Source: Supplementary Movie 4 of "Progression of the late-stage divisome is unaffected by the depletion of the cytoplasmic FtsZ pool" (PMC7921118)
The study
The authors use the antibiotic ADEP, which activates the ClpP protease to degrade the division protein FtsZ, to deplete the cytoplasmic FtsZ pool in the rod-shaped bacterium Bacillus subtilis. They then follow division sites at different stages by time-lapse microscopy.

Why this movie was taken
It follows FtsZ together with PBP2b, a septal peptidoglycan synthase, in the same cells. Strain CM03 expresses mCherry-FtsZ and GFP-PBP2b. Cells were exponentially growing, preincubated with ADEP2 for 10 min, then filmed on agarose containing 0.125 µg/ml ADEP2; imaging began about 15–20 min after ADEP was added. Both panels show the same field as a fluorescence and phase contrast overlay: left, mCherry-FtsZ (red); right, GFP-PBP2b (green). Filled and open arrows mark division sites that the authors chose to follow and compare. The printed clock runs from 0 to 99 min. Scale bar 5 µm.

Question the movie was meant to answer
What happens to each marked division site during ADEP treatment, and how does this relate to the FtsZ and PBP2b signals there?

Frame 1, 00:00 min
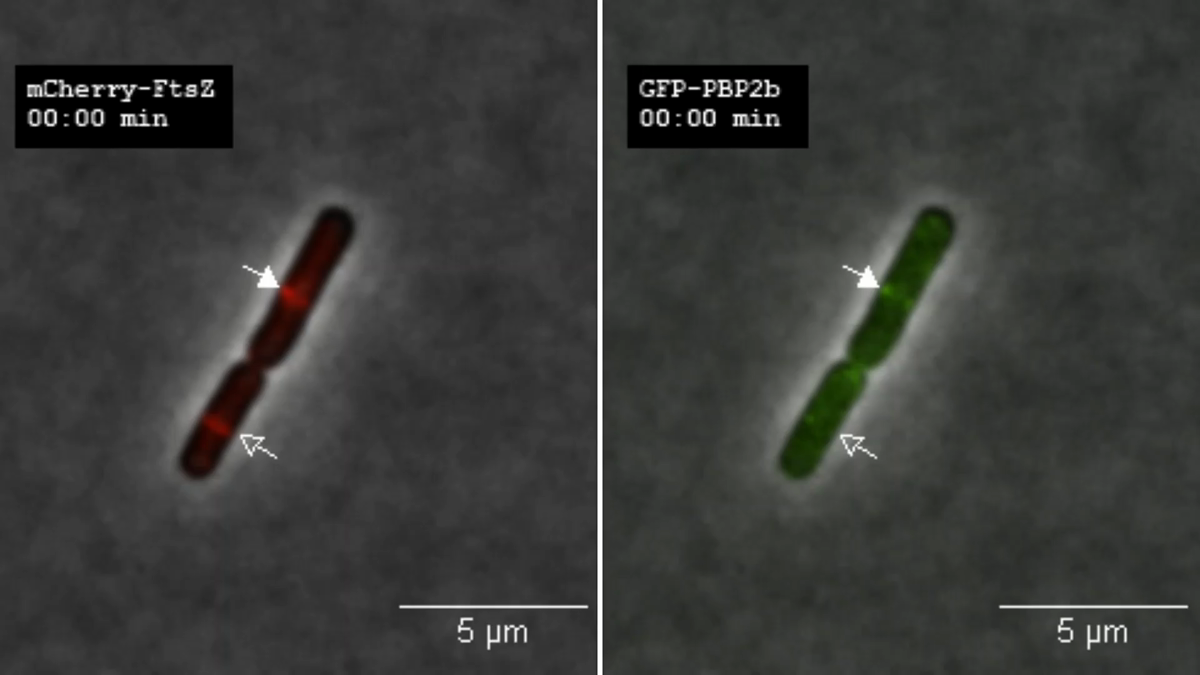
Two sister *Bacillus subtilis* cells lie end to end, still touching at the deep cleft left by their last division, and each has already begun preparing the next one. FtsZ, a tubulin-like GTPase, normally polymerises at midcell into treadmilling filaments that condense into a Z-ring, with subunits exchanging continuously with the cytoplasmic pool. The ring later recruits membrane-spanning proteins, including PBP2b, a transpeptidase that crosslinks septal peptidoglycan as the cross-wall grows inward. ADEP makes ClpP degrade FtsZ, draining the pool that feeds the ring, so the experiment asks whether a site's maturity decides whether it can still finish.

ADEP has been acting for roughly 15–20 min, yet both cells still hold a Z-ring, seen as an mCherry-FtsZ band across the cell at each arrow. The two sites differ in PBP2b. At the filled arrow it flanks the cell as two spots in line with FtsZ, as expected for a ring seen side-on, so synthesis machinery has probably arrived. At the open arrow there is only a faint speck, little above the signal spread through the rest of the cell, which suggests an earlier stage. Neither site shows clear constriction, so FtsZ alone would not distinguish them. Some PBP2b also remains near the old division cleft, probably left over from that septum.

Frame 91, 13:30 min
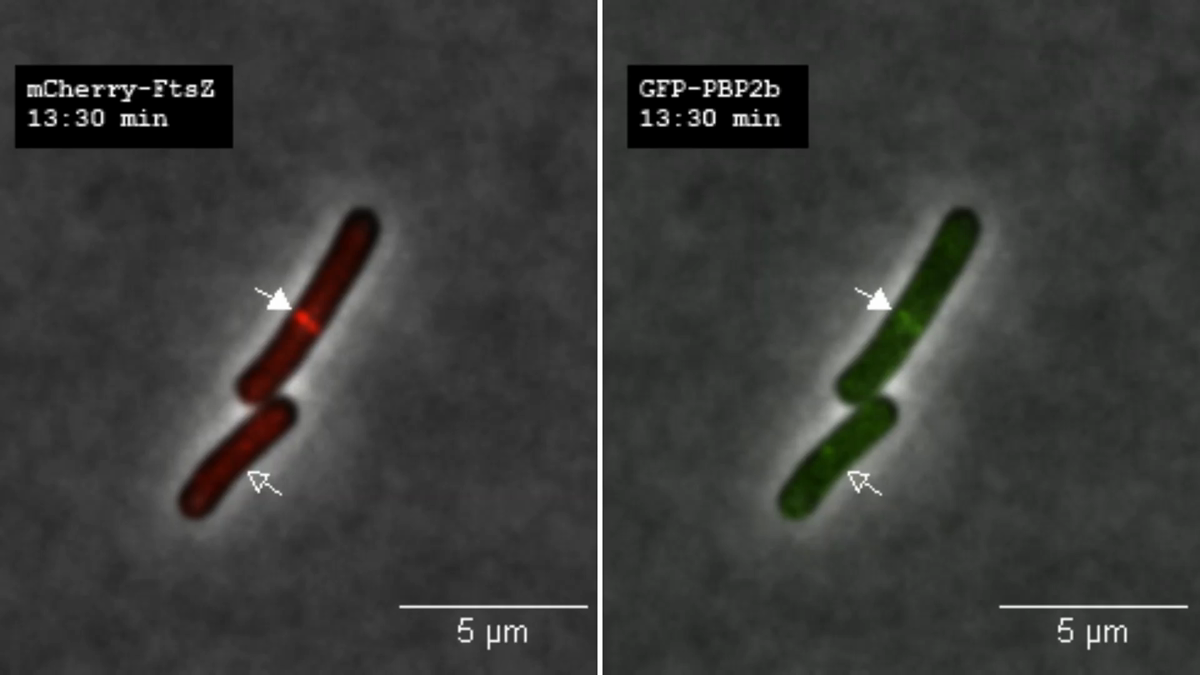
The two sites now part ways: the less mature Z-ring is lost while the more mature one persists and tightens. At the open arrow, the FtsZ band is already weaker and more scattered by 4:30, only a trace at 9:00, and gone by 13:30. PBP2b never forms a band there, only a faint speck. A young ring probably disassembles because subunits that leave are no longer replaced as ClpP drains the pool.

Yet diffuse mCherry in the cells rises by roughly half over the same minutes, so it does not report that pool. The tag probably sits on FtsZ's N-terminus, the end ADEP-ClpP attacks; in other work, N-terminally GFP-tagged FtsZ lost only its C-terminal tail and accumulated as a stable product [PMC7327170].

At the filled arrow, FtsZ becomes a thinner, brighter band, and PBP2b spreads from a spot at the cell edge into a weak bar at the same place. Filaments there are probably condensing, and the divisome may help retain them, though this is correlation only. The cell shows no clear constriction yet.

Both cells keep elongating, so ADEP has not stopped growth. By 13:30 the sisters have slipped past each other at their old cleft, completing an earlier division, not one at a marked site.

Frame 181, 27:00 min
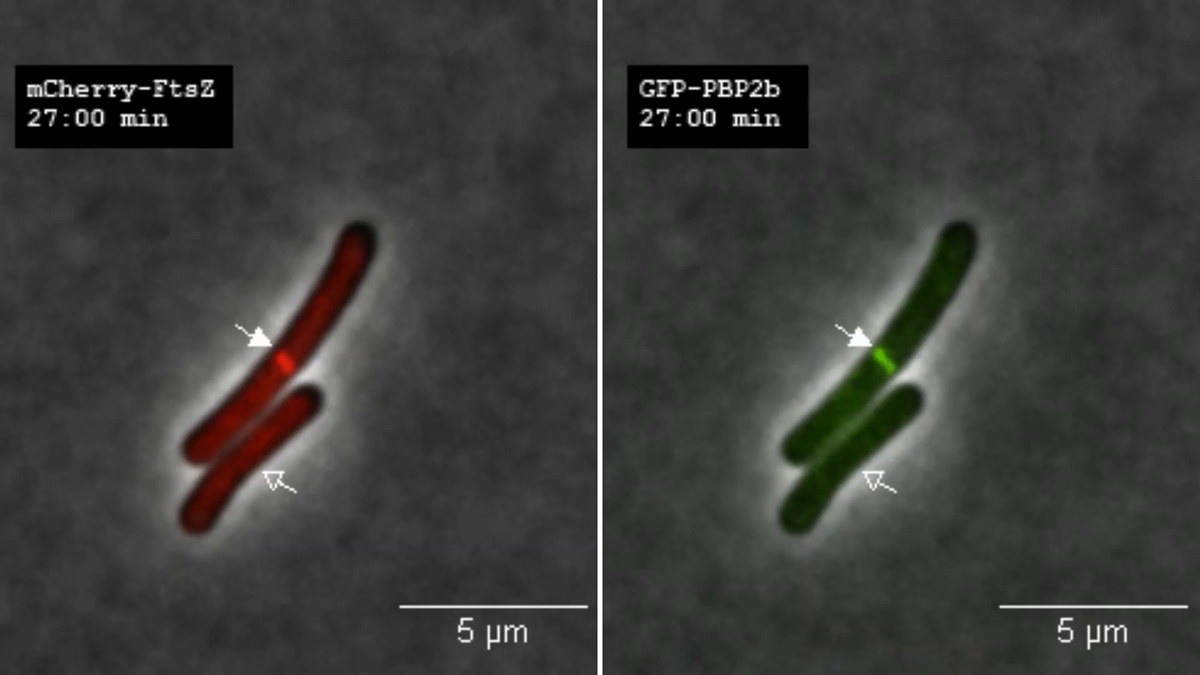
The surviving division site is now loading its wall-building machinery, even though ADEP should still be draining the FtsZ pool. At the filled arrow, PBP2b builds from a weak bar into a crisp, bright band across the cell, with its clearest rise between 18:00 and 22:30. Recruitment was therefore only beginning at the start of the movie. FtsZ was already concentrated here before this rise, which fits FtsZ acting as the scaffold for late divisome proteins.

As PBP2b loads, the FtsZ band also starts to shorten across the cell, from about 0.7 µm at 13:30 to a little under 0.6 µm at 27:00, while PBP2b spans nearly 0.8 µm. That is probably the first sign of a narrowing ring, with PBP2b beginning to build septum, although its presence does not prove activity and loss of FtsZ from the ring's edges would look similar. The outline shows no clear constriction, but in *B. subtilis* a cross-wall can grow inward before the outer wall visibly splits.

At the open arrow, FtsZ does not return and the PBP2b speck disappears, as expected if PBP2b cannot stay without a ring. Both cells lengthen by roughly 25–30%, sliding alongside each other, so the lost site reflects failed division rather than stalled growth.

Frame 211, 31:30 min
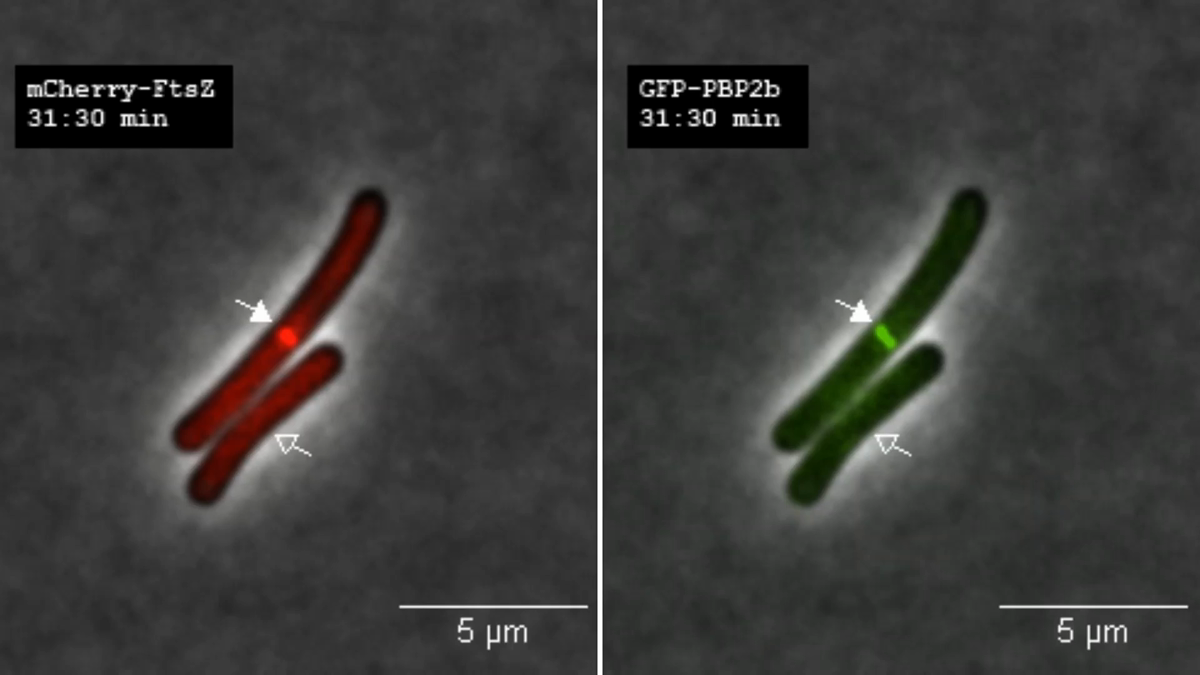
The surviving division site keeps adding wall-building machinery around a Z-ring that has already begun to narrow, so cross-wall growth is probably under way. At the filled arrow, FtsZ is a compact, rounded spot a little over 0.5 µm wide, only slightly shorter than at 27:00. PBP2b still spans about three quarters of a micrometre, but its band thickens and its total signal rises further. A Z-ring at the septum's leading edge, with PBP2b also on the membrane of the new septum behind it, would look like this.

The FtsZ spot looks brighter than before, but the signal reaches the display's limit and varies with focus, so its brightness cannot separate a contracting ring from partial loss at the ring's edges. The cell outline is still not clearly pinched, which fits a septum growing inside an intact outer wall. If so, this site can proceed without a normal FtsZ supply.

At the open arrow, neither protein reassembles, although both cells lengthen by roughly a tenth. That cell is still growing without a visible division site.

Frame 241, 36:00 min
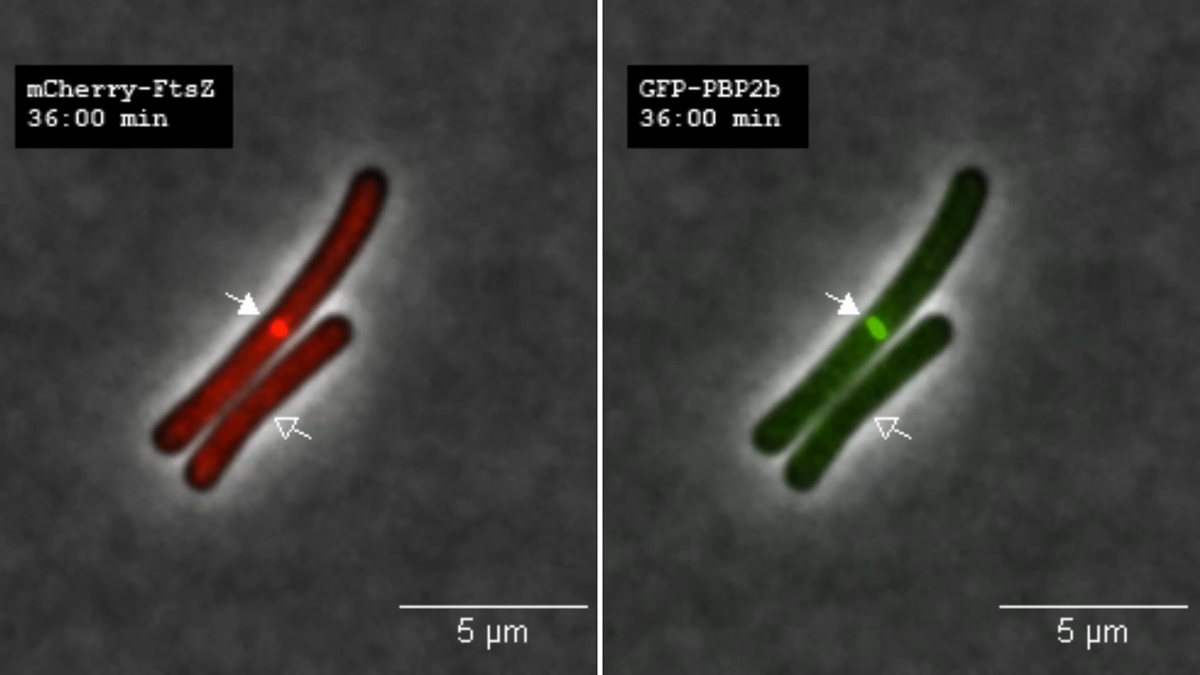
Loading of the wall-building machinery at the surviving site is at or near its height, still centred on a narrowed Z-ring. At the filled arrow, PBP2b thickens from a bar into an oval and its total signal rises again, but it remains about 0.7 µm long across the cell, barely shorter than before. FtsZ remains a bright, compact spot roughly 0.55 µm wide. PBP2b is probably adding peptidoglycan around the ring while some of it lies on the new septal membrane, which would keep its signal wider than that of FtsZ.

The thickening alone does not show PBP2b following the ring inward, because its brightest part has reached the display's limit, which broadens it. The outline still shows no distinct cleft, so the daughters have not visibly separated.

At the open arrow, neither protein returns, although both cells lengthen by roughly a tenth. Growth alone has not allowed a new ring to form there.

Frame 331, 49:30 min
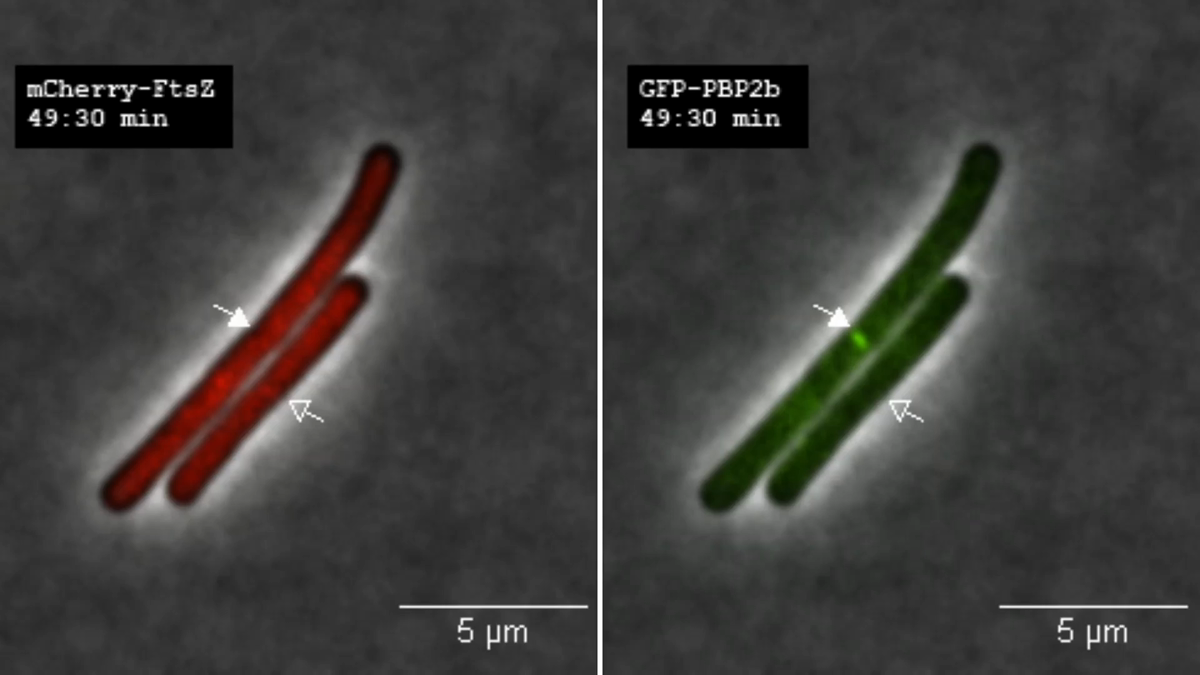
The surviving division site is probably in its final steps: the Z-ring comes apart first, and the septal synthase narrows and thins after it. At the filled arrow, the compact FtsZ spot is reduced to a faint trace by 40:30 and gone by 45:00. PBP2b is still bright at 40:30, then loses about half its signal and shortens from about 0.7 to 0.55 µm by 49:30, as expected if it follows the septum's closing edge. At 45:00 a dark gap in diffuse mCherry cuts into one side of the cell here, fainter at 49:30, which may be the cross-wall displacing cytoplasm.

In untreated *B. subtilis*, FtsZ often remains at the new poles after division [PMC7078482], so this complete loss probably reflects ADEP as well as ring maturity. ADEP could have destroyed the ring before closure, but FtsZ narrowed before vanishing, unlike the scattered, weakening band at the open arrow. Closure remains inferred, and the daughters have not visibly separated.

Both cells lengthen by roughly a quarter, yet neither forms a new Z-ring. Diffuse mCherry is now almost three times its starting level, so the tagged protein is plentiful but not assembling; intact untagged FtsZ is probably what is missing.

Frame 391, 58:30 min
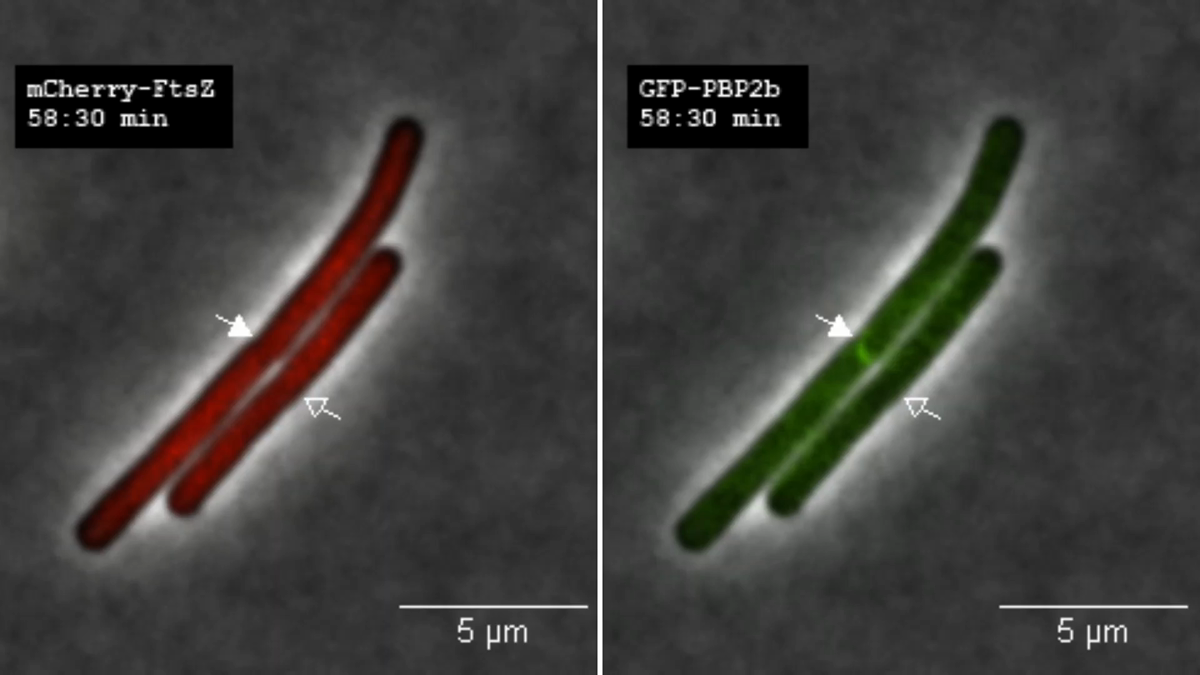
The surviving site is probably at or past closure of its cross-wall, and the outer wall may be starting to yield around it. At the filled arrow, PBP2b dims from a compact spot at 49:30 to a weaker streak at 54:00, and at 58:30 it forms a thin, slightly curved streak over part of the cell's width. The streak is no more than marginally longer than the earlier spot, so the change looks like loss of protein from the septum more than spreading over it; the curve may come from a tilted or unevenly filled septum. The gap in diffuse mCherry shows again on one side of the cell at 54:00, but is shallow at 58:30.

The outline now shows a slight notch beside the streak, the first hint of cleavage. FtsZ stays absent from this site, so these late steps need no visible Z-ring, which makes ring loss before closure less likely, though not excluded.

Both cells lengthen by nearly a fifth. At the open arrow, neither protein reassembles, and that cell remains an undivided, growing rod.

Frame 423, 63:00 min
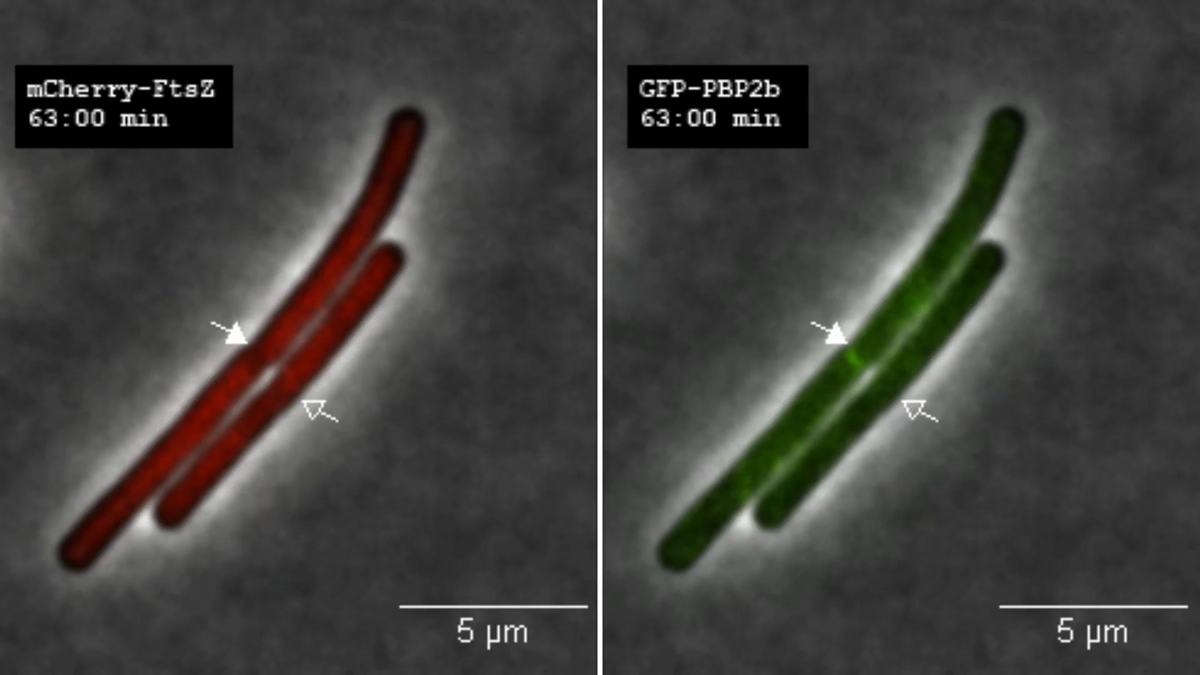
The cross-wall at the filled arrow now probably separates two daughter compartments, and the outer wall is beginning to split around it. The diffuse mCherry, which was only shallowly reduced at this site at 58:30, is now interrupted by a darker line across the cell, falling to about two thirds of the level on either side, as expected where a septum displaces cytoplasm. This extends the one-sided gaps seen at 45:00 and 54:00 across the width. The outline also dips more clearly here, and the gap to the neighbouring cell widens beside it. Autolysins, enzymes that cut peptidoglycan, are probably starting to free the new poles. Light microscopy cannot show whether the compartments are fully sealed.

PBP2b changes from a curved to a short, straighter streak along this line and is slightly dimmer, as expected for an uneven remnant on the septal membrane.

Both cells lengthen by about 7%. The open-arrow cell shows no such line and no protein band, so it still grows as one undivided rod.

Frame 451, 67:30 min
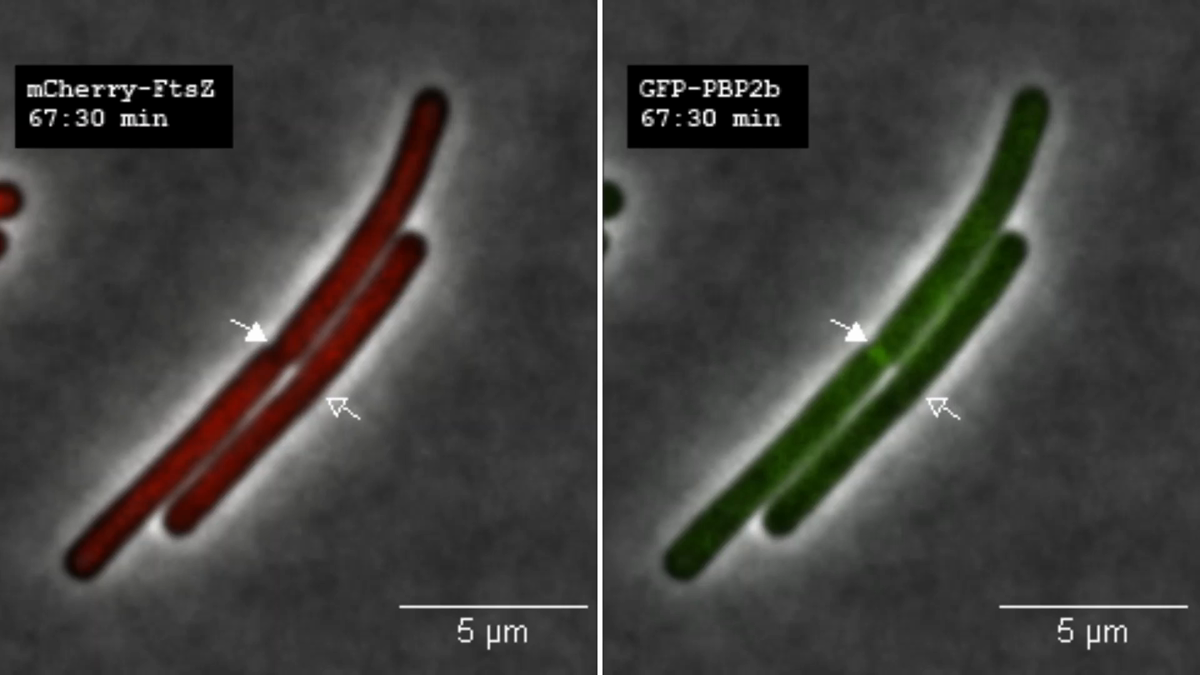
The two daughters at the filled arrow are beginning to come apart, as the outer wall splits further along the finished or nearly finished septum. The outline now has a distinct notch on the side facing away from the neighbouring cell, and the dark break in diffuse mCherry-FtsZ is clearer across the cell. Its persistence supports a real cross-wall excluding cytoplasm. Autolysins are probably cutting the shared peptidoglycan from the outside inward, letting the new poles start to round, but the daughters remain attached.

PBP2b changes from a thin streak to a shorter, broader and slightly softer patch at the same place. It is probably residual protein on the septal membranes, dispersing now that there is little left to build, although this resolution cannot assign it to one daughter or both.

Both cells lengthen by about 5–6%. The open-arrow cell still has no notch, cytoplasmic break or protein band, so it keeps elongating without dividing.

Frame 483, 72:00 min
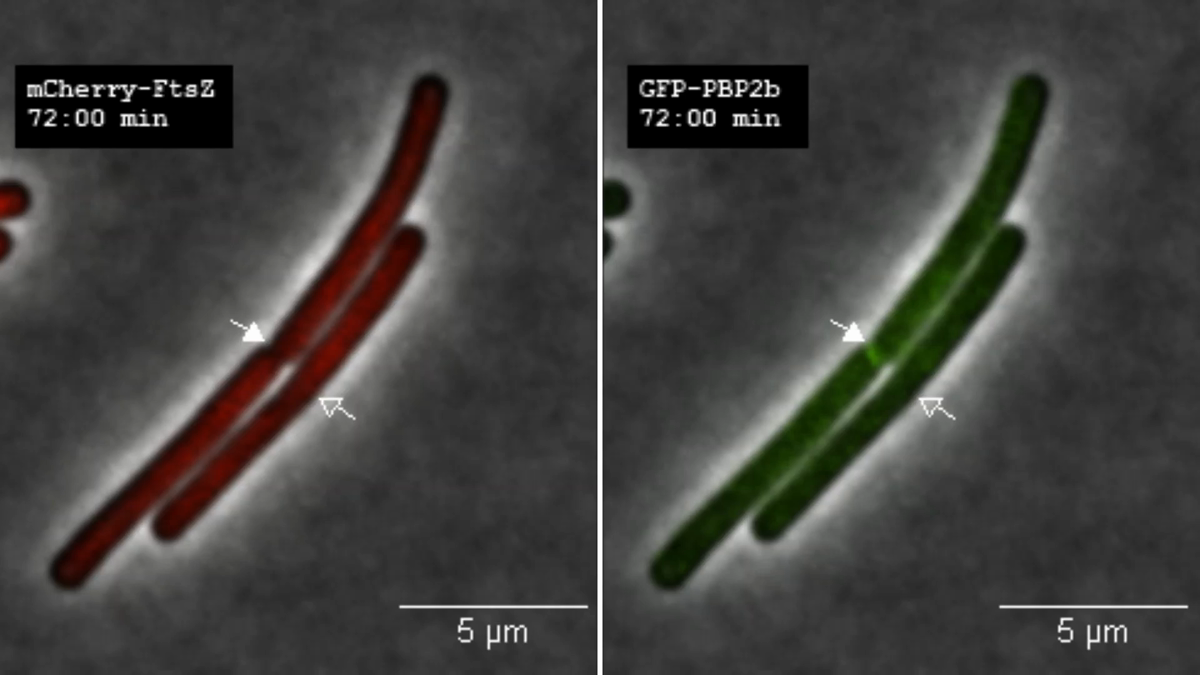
The daughters at the filled arrow continue to separate slowly, with the outer wall splitting a little deeper while the new poles stay joined. The notch on the side away from the neighbouring cell is slightly sharper, and the break in diffuse mCherry-FtsZ still crosses the cell at the same place. A break that persists while the cell grows fits a fixed cross-wall better than a chance gap in cytoplasmic signal. Autolysins are probably still cutting the shared peptidoglycan, a step that needs no Z-ring.

PBP2b tightens from a soft patch back to a short, narrow streak along the septum. That weakens my earlier reading of steady dispersal: a small residual pool on the septal membranes, seen at changing tilt or focus, would also look like this.

Both cells lengthen by about 4–5%, so growth continues. The open-arrow cell still gathers no FtsZ or PBP2b into a band and has no cross-wall. The loss of its young ring has not been repaired an hour later.

